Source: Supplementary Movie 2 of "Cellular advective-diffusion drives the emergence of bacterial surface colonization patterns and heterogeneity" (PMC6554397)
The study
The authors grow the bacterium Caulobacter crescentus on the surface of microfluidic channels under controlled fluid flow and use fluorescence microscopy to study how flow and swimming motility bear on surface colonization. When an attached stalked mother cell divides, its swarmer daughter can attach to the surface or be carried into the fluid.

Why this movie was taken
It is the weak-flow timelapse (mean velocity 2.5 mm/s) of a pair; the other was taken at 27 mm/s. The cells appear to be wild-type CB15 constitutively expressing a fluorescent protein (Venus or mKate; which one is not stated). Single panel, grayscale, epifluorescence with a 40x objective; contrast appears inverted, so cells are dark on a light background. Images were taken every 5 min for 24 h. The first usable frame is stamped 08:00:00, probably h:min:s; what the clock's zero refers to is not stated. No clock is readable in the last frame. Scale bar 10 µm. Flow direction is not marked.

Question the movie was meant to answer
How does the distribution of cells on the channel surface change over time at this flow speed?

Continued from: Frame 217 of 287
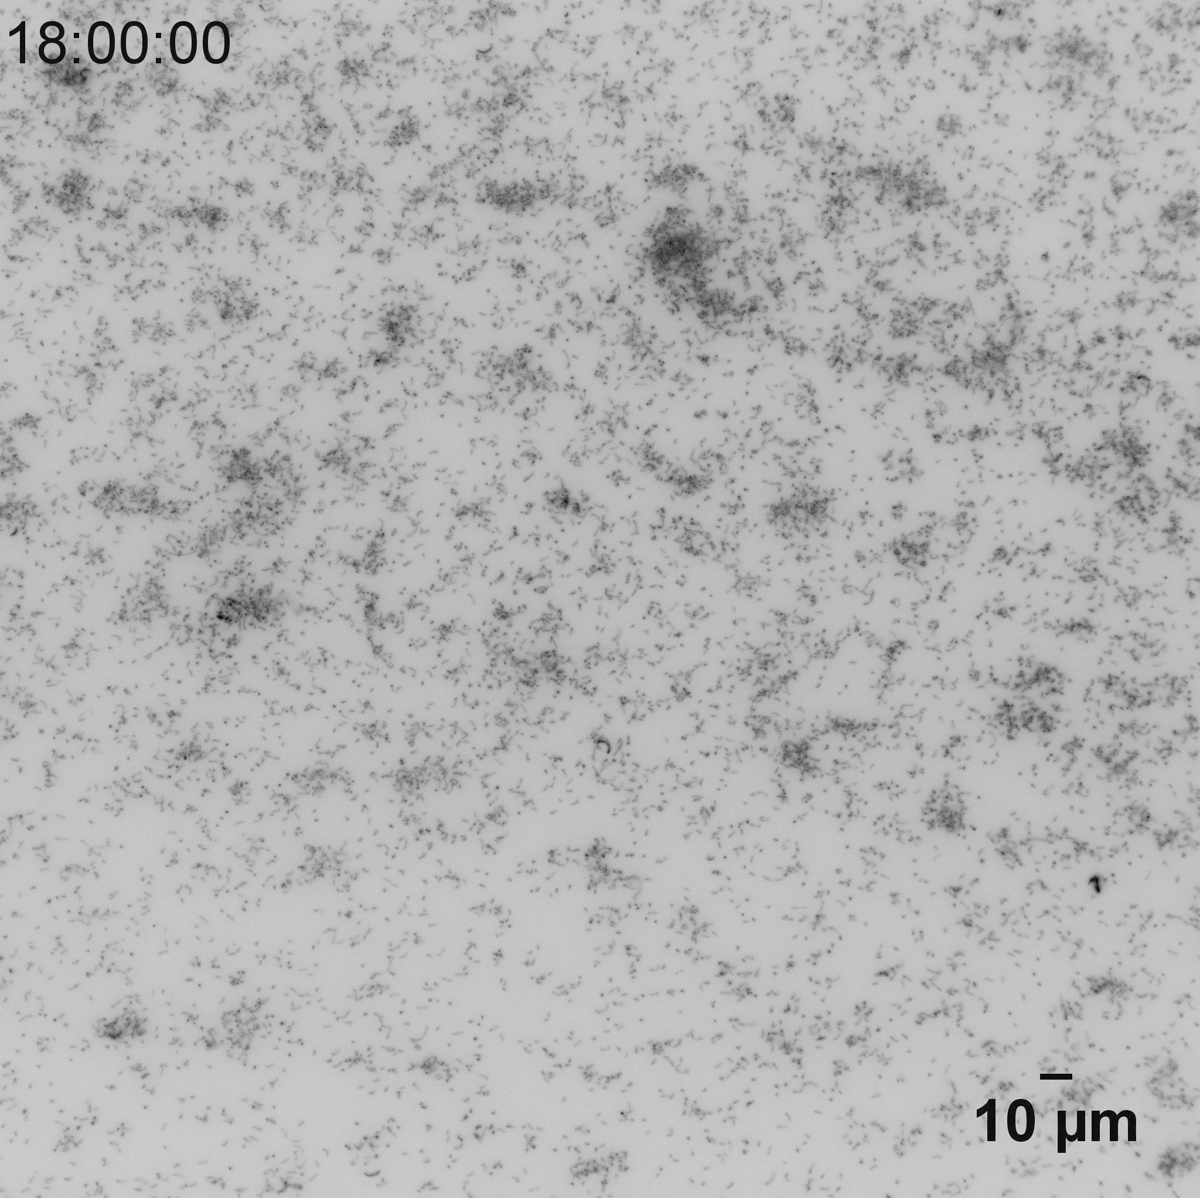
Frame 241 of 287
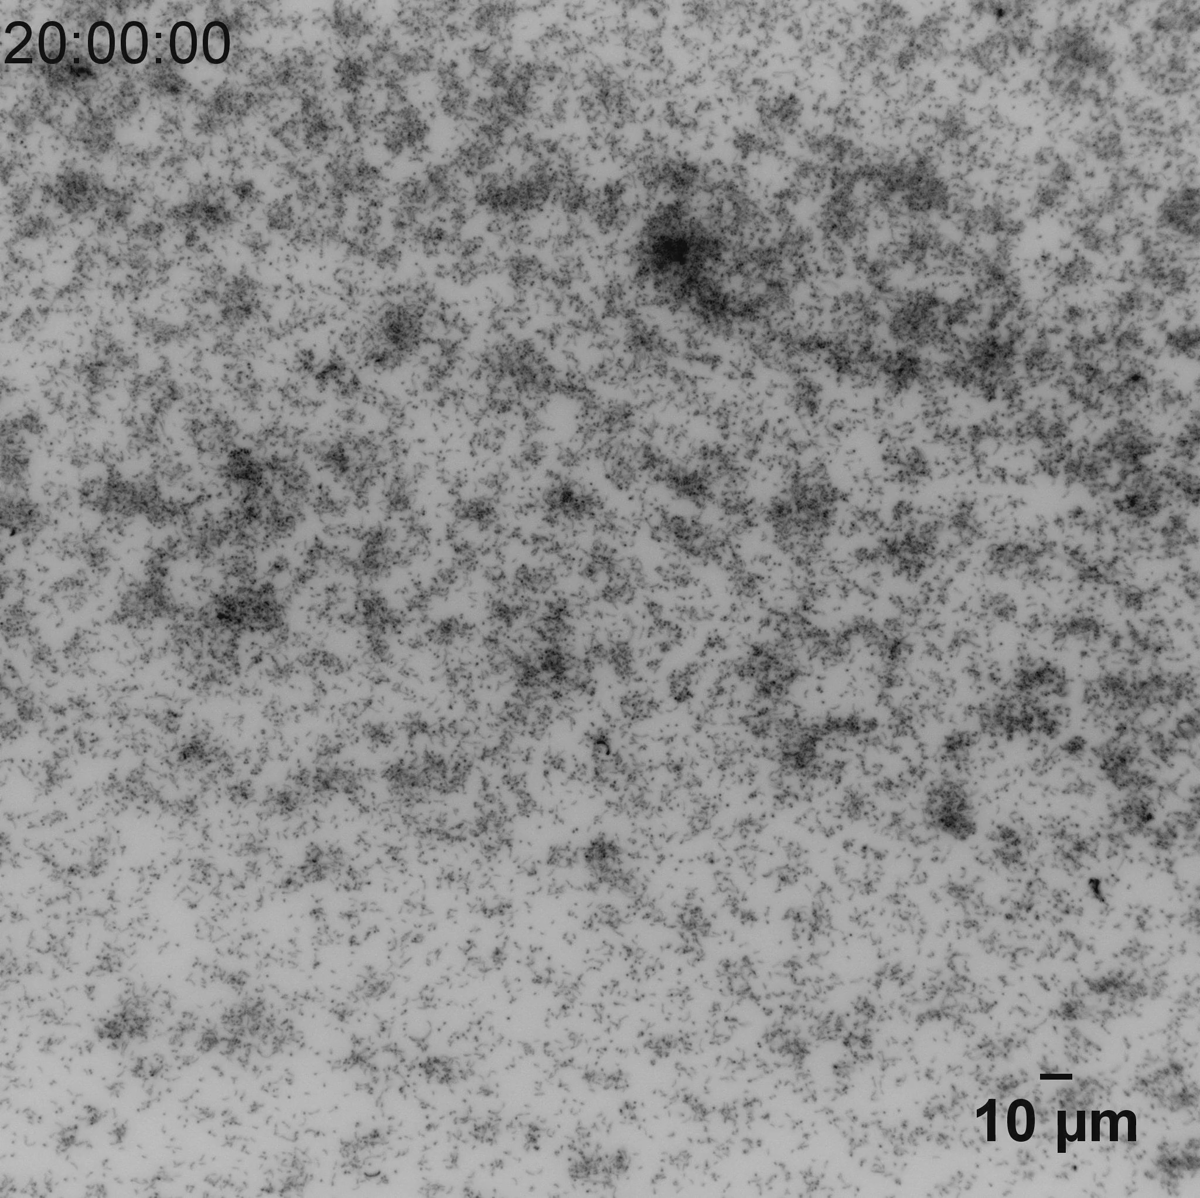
The colony is changing from a patchy network into a nearly continuous carpet, because a growing population of mothers keeps releasing daughters into shrinking gaps. Across the upper two-thirds, cells accumulate steadily and bare glass contracts to small islands, with no visible plateau or wave of detachment; total signal rises about 2.2-fold in two hours. The haze in the gaps rises in step and stays weaker over the sparser lower region, so much of it is probably glow from attached cells nearby. Unfocused cells in the fluid or on the opposite wall could add to it. Darkness alone therefore overstates surface growth.

Retention still leaves its mark within this carpet. The crescent's core intensifies without moving, consistent with cells stacking, while settlers fill its inner side and thicken the band toward the clusters at upper right. The compact group near the center also keeps thickening, nearly doubling its signal.

The lower region gains many scattered cells and small clumps but remains the sparsest. Its delay persists even as colonization advances, so dispersal probably spreads the colony without fully erasing where it began; uneven upstream supply remains possible.

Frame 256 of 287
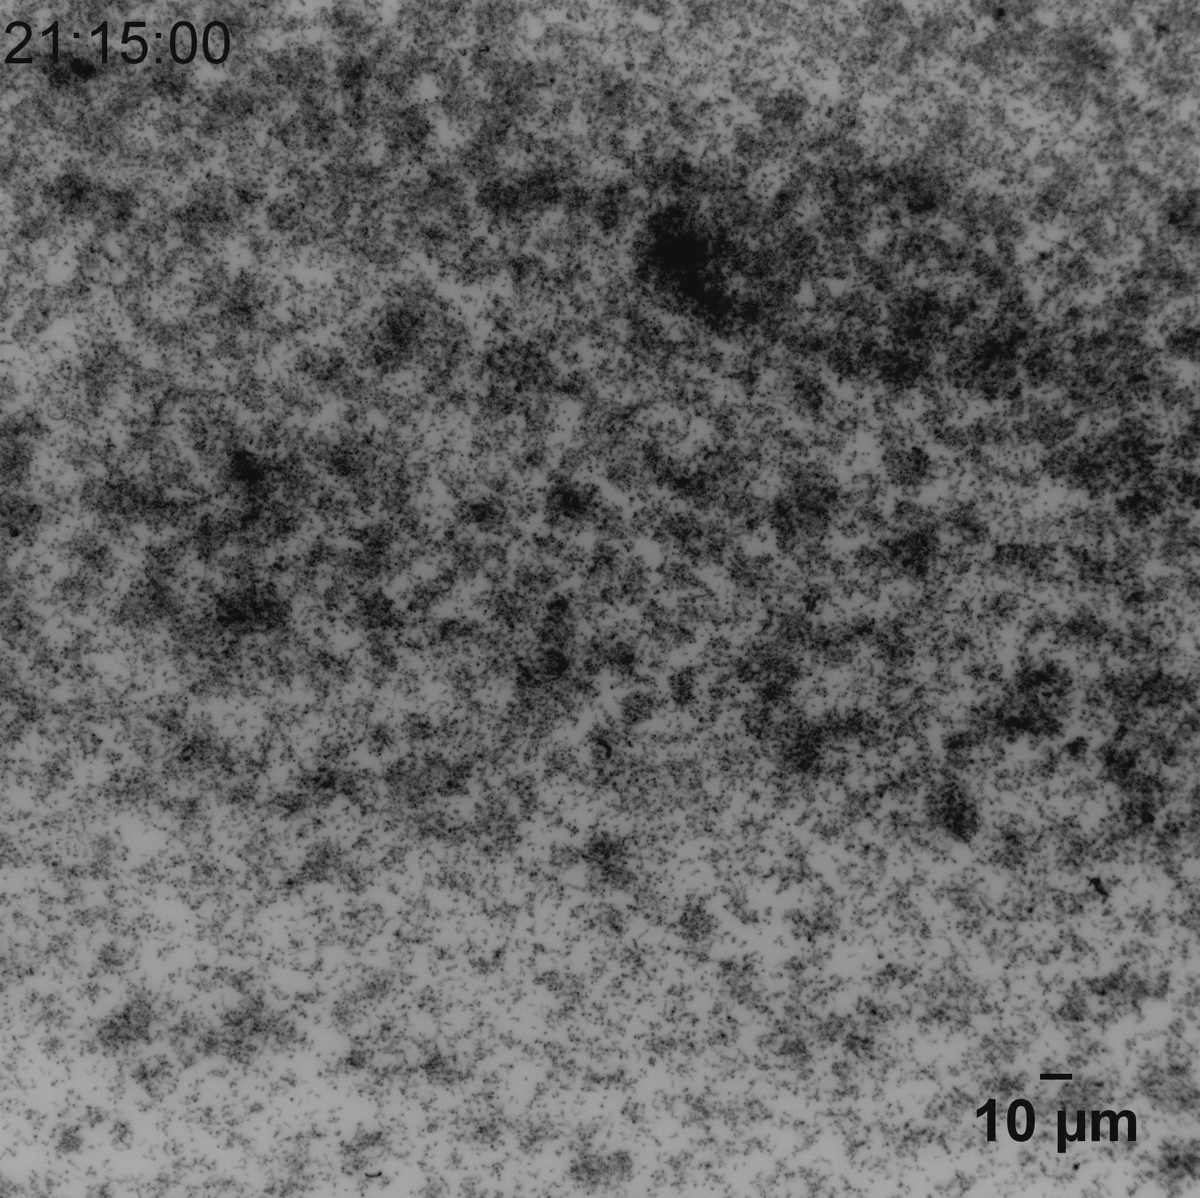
The carpet is closing and probably beginning to thicken, because daughters still settle while the upper surface runs short of open glass. Across the upper two-thirds, cells invade the remaining bare islands from their edges and as scattered settlers. No clusters break away, so holdfast attachment and growth still outpace any loss to this weak flow.

The crescent's dense core appears to spread along the arc, although its darkest part is nearing the display limit, and its concave side fills until it merges with the band of clusters to the right. Local retention probably drives this, with cells stacking where glass is already occupied. Total signal rises about 1.6-fold in these 75 minutes, the pace of the preceding hours, so ongoing division can account for it without a burst of arrivals. The gaps also turn hazier, most strongly around the densest areas, which fits glow from crowded or stacked cells better than a uniform suspension.

The lower region gains settlers but stays the most open, trailing the upper field by a little over an hour in total signal, much as it did earlier. Weak flow has therefore blurred the early pattern without erasing it.

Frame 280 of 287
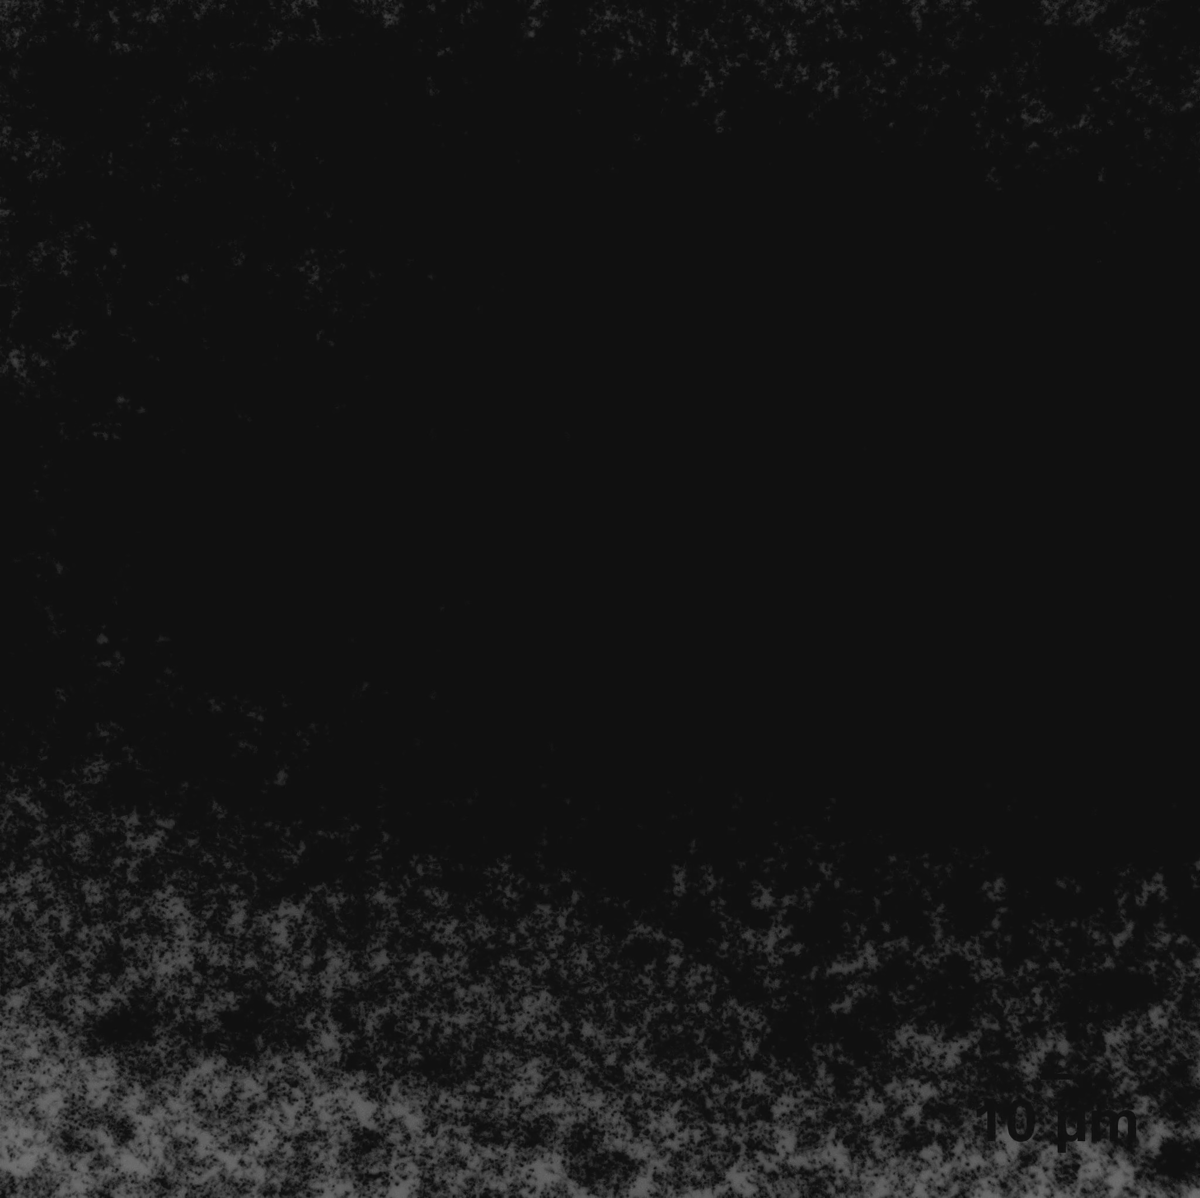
The colony is growing into a layer too dense for this assay to resolve, because nearly every attached cell can be a mother and each round of division now adds a huge number of cells. The signal closes over the old crescent and its neighboring clusters first, then spreads steadily through the central carpet to the right edge. Dense founders thus lead and late-settled gaps follow.

The uniform dark area, about four fifths of the field, does not prove complete coverage: the signal has reached its display limit, and light from stacked cells or cells in the fluid fills remaining gaps. A plateau in growth, detachment, or swarmers failing to find glass would be hidden there. Where signal can still be read, in the lower region, it rises about 1.7-fold in the first 75 minutes, so growth there shows no sign of slowing before saturation.

The lower region still shows clumps and open spaces, resembling the central carpet a little over an hour ago. It therefore trails by roughly half to one doubling, a lasting trace of sparser early settlement. The top and left edges also stay more open, though uneven illumination could exaggerate this.

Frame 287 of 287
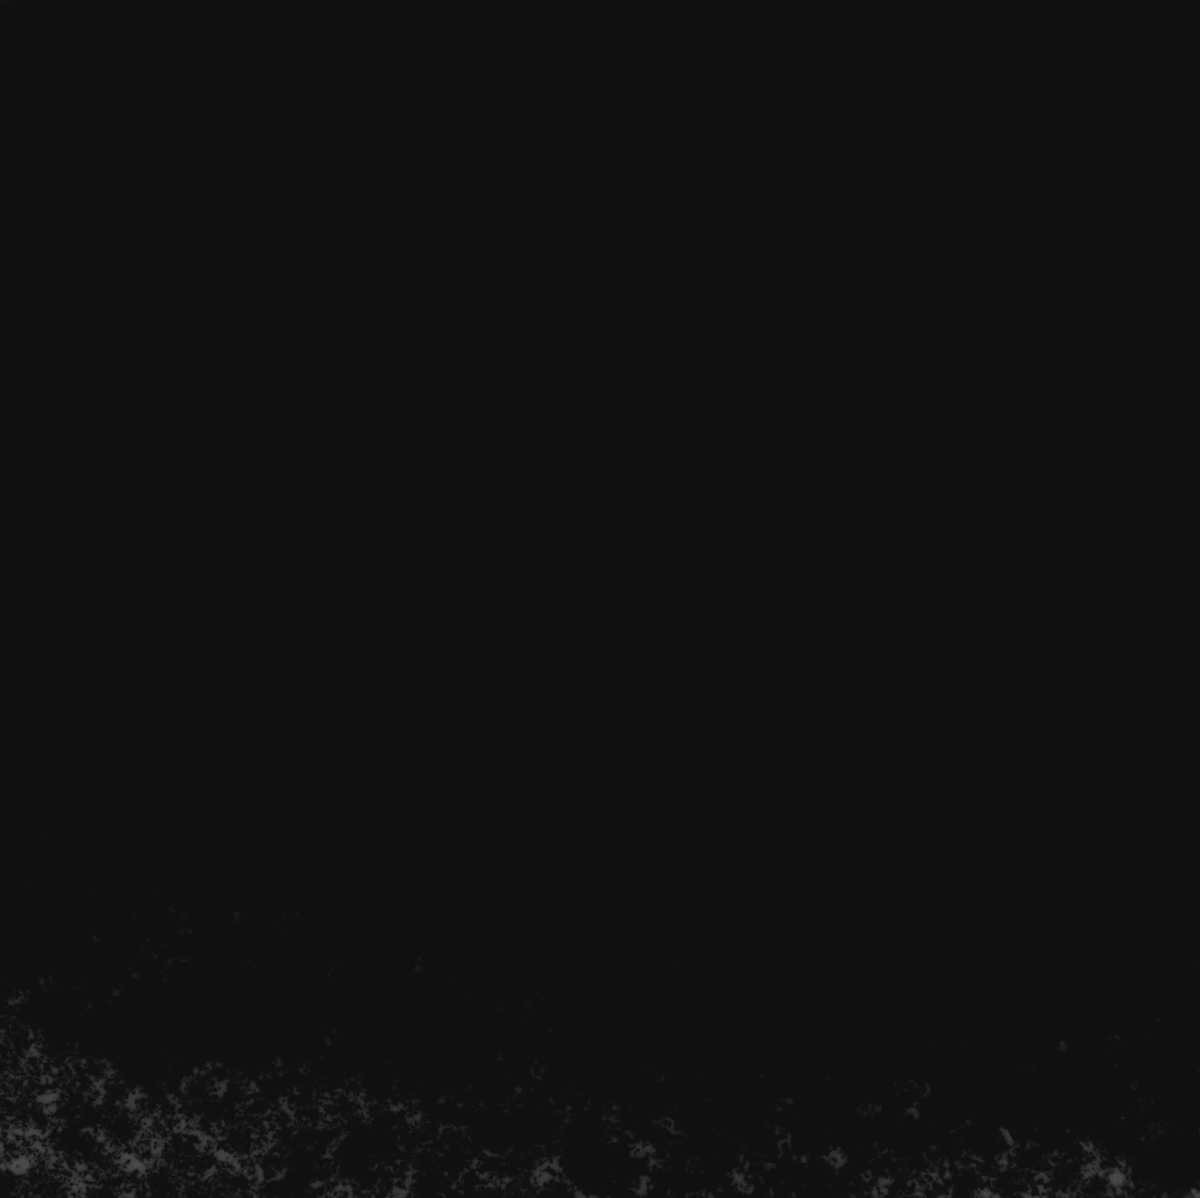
The last open areas are now filling, as attached mothers probably keep dividing and daughters settle among them; saturated areas would hide any detachment. Over these 35 minutes the top and left edges close first, then the lower region dims steadily until only a thin strip along its margin, widest at lower left, still shows gaps. These gaps shrink in place around existing clumps, so the closing edge is not a front of migrating cells: each area reaches the display limit in order of its density. A third of a division cycle would add only about a quarter more cells, but that, plus haze from stacked or suspended cells, is enough to push nearly full areas past the limit.

The lower region therefore ends only slightly behind, which supports a lag of about one doubling or less. Under weak flow, retention built the clusters while dispersed settlement, probably by local swarmers plus some upstream arrivals, joined them into a near-continuous layer. In the paired 27 mm/s movie, two founders form compact streaks along the flow, only a handful of other groups appear in 24 h, and most glass stays bare. That contrast fits weak flow letting more swarmers reach the surface, although the weak-flow field also began with about twenty times more cells.

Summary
Caulobacter colonizes this surface by coupling anchored growth to dispersal. From other work, holdfast-fixed stalked mothers divide repeatedly, and each swarmer daughter must attach before adding another surface-bound mother. Roughly 40 scattered cells at 0 h become nearly 400 by 08:00, mostly singles and small groups with a few tight clusters grown in place. Cell number then doubles about every 2.2 hours until 16:00. Clusters become denser, probably through retained daughters, while isolated mothers visibly divide and lose their daughters within minutes, and new cells settle on bare glass, either local swarmers or upstream arrivals. By 18:00 scattered settlers link the clusters into a patchy network. By 21:15 a near-continuous carpet covers the upper two-thirds, with the densest clusters probably stacking. The lower region grows at the same rate but stays at about half the upper density while cells can be counted, lagging by about one to two hours. By the end (about 23:50 from frame number), signal fills all but the lower margin. Display saturation and haze prevent any reading of true coverage or a growth plateau. No mass detachment is visible before saturation.

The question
Under weak flow, cells change from sparse singles and small clusters to a widely spread, almost continuous layer. New settlers fill open glass between clusters, and contrast in signal between 10 µm patches falls from about 0.9 of the mean at 08:00 to 0.2 at 21:00, partly because haze flattens it. Dense founders remain the densest spots and the lower region stays sparser. The movie answers this clearly from the start to about 21:15 (frames 1, 97, 145, 217 and 256), but not at the end, where frame 287 is saturated. In the 27 mm/s movie, two founders form compact streaks, few new groups appear, and most glass stays bare after 24 h. This supports more frequent settlement in weak flow, but starting densities differ about twentyfold and there is one movie per speed. Swimming swarmers cannot be followed between images, so local and upstream arrivals remain unseparated.

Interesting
The lower region keeps about half the upper density for hours in the same medium while growing at the same rate. Swarmers may settle mainly near their source, preserving the founding pattern; uneven upstream supply or local flow could do the same. The lag is clear before saturation, its cause uncertain. Mixing sparse cells of one label with another and mapping daughter distances would test this.

The compact group near the center stalls between 10:00 and 12:00, gaining about a tenth in signal while the population nearly doubles, then expands with increasing speed. Its mothers may at first have retained few daughters or divided slowly. I am fairly sure of the pattern. Meanwhile, 76 of 136 cells isolated at 08:00 are still alone three hours later, and many of these cycle through division, so retention varies greatly between mothers. Single-cell tracking at higher magnification would show what decides departure.

A few long, curved, strongly fluorescent objects persist for hours, such as the arc near the top, present from before 08:00, and a curved object below center that brightens after 16:00. They are probably filamentous cells with delayed division, since one object near the right side begins as a single long rod and later bends into a compact bright mass. Small chains of cells remain possible; confidence is moderate. Membrane and DNA staining with faster imaging would distinguish these.

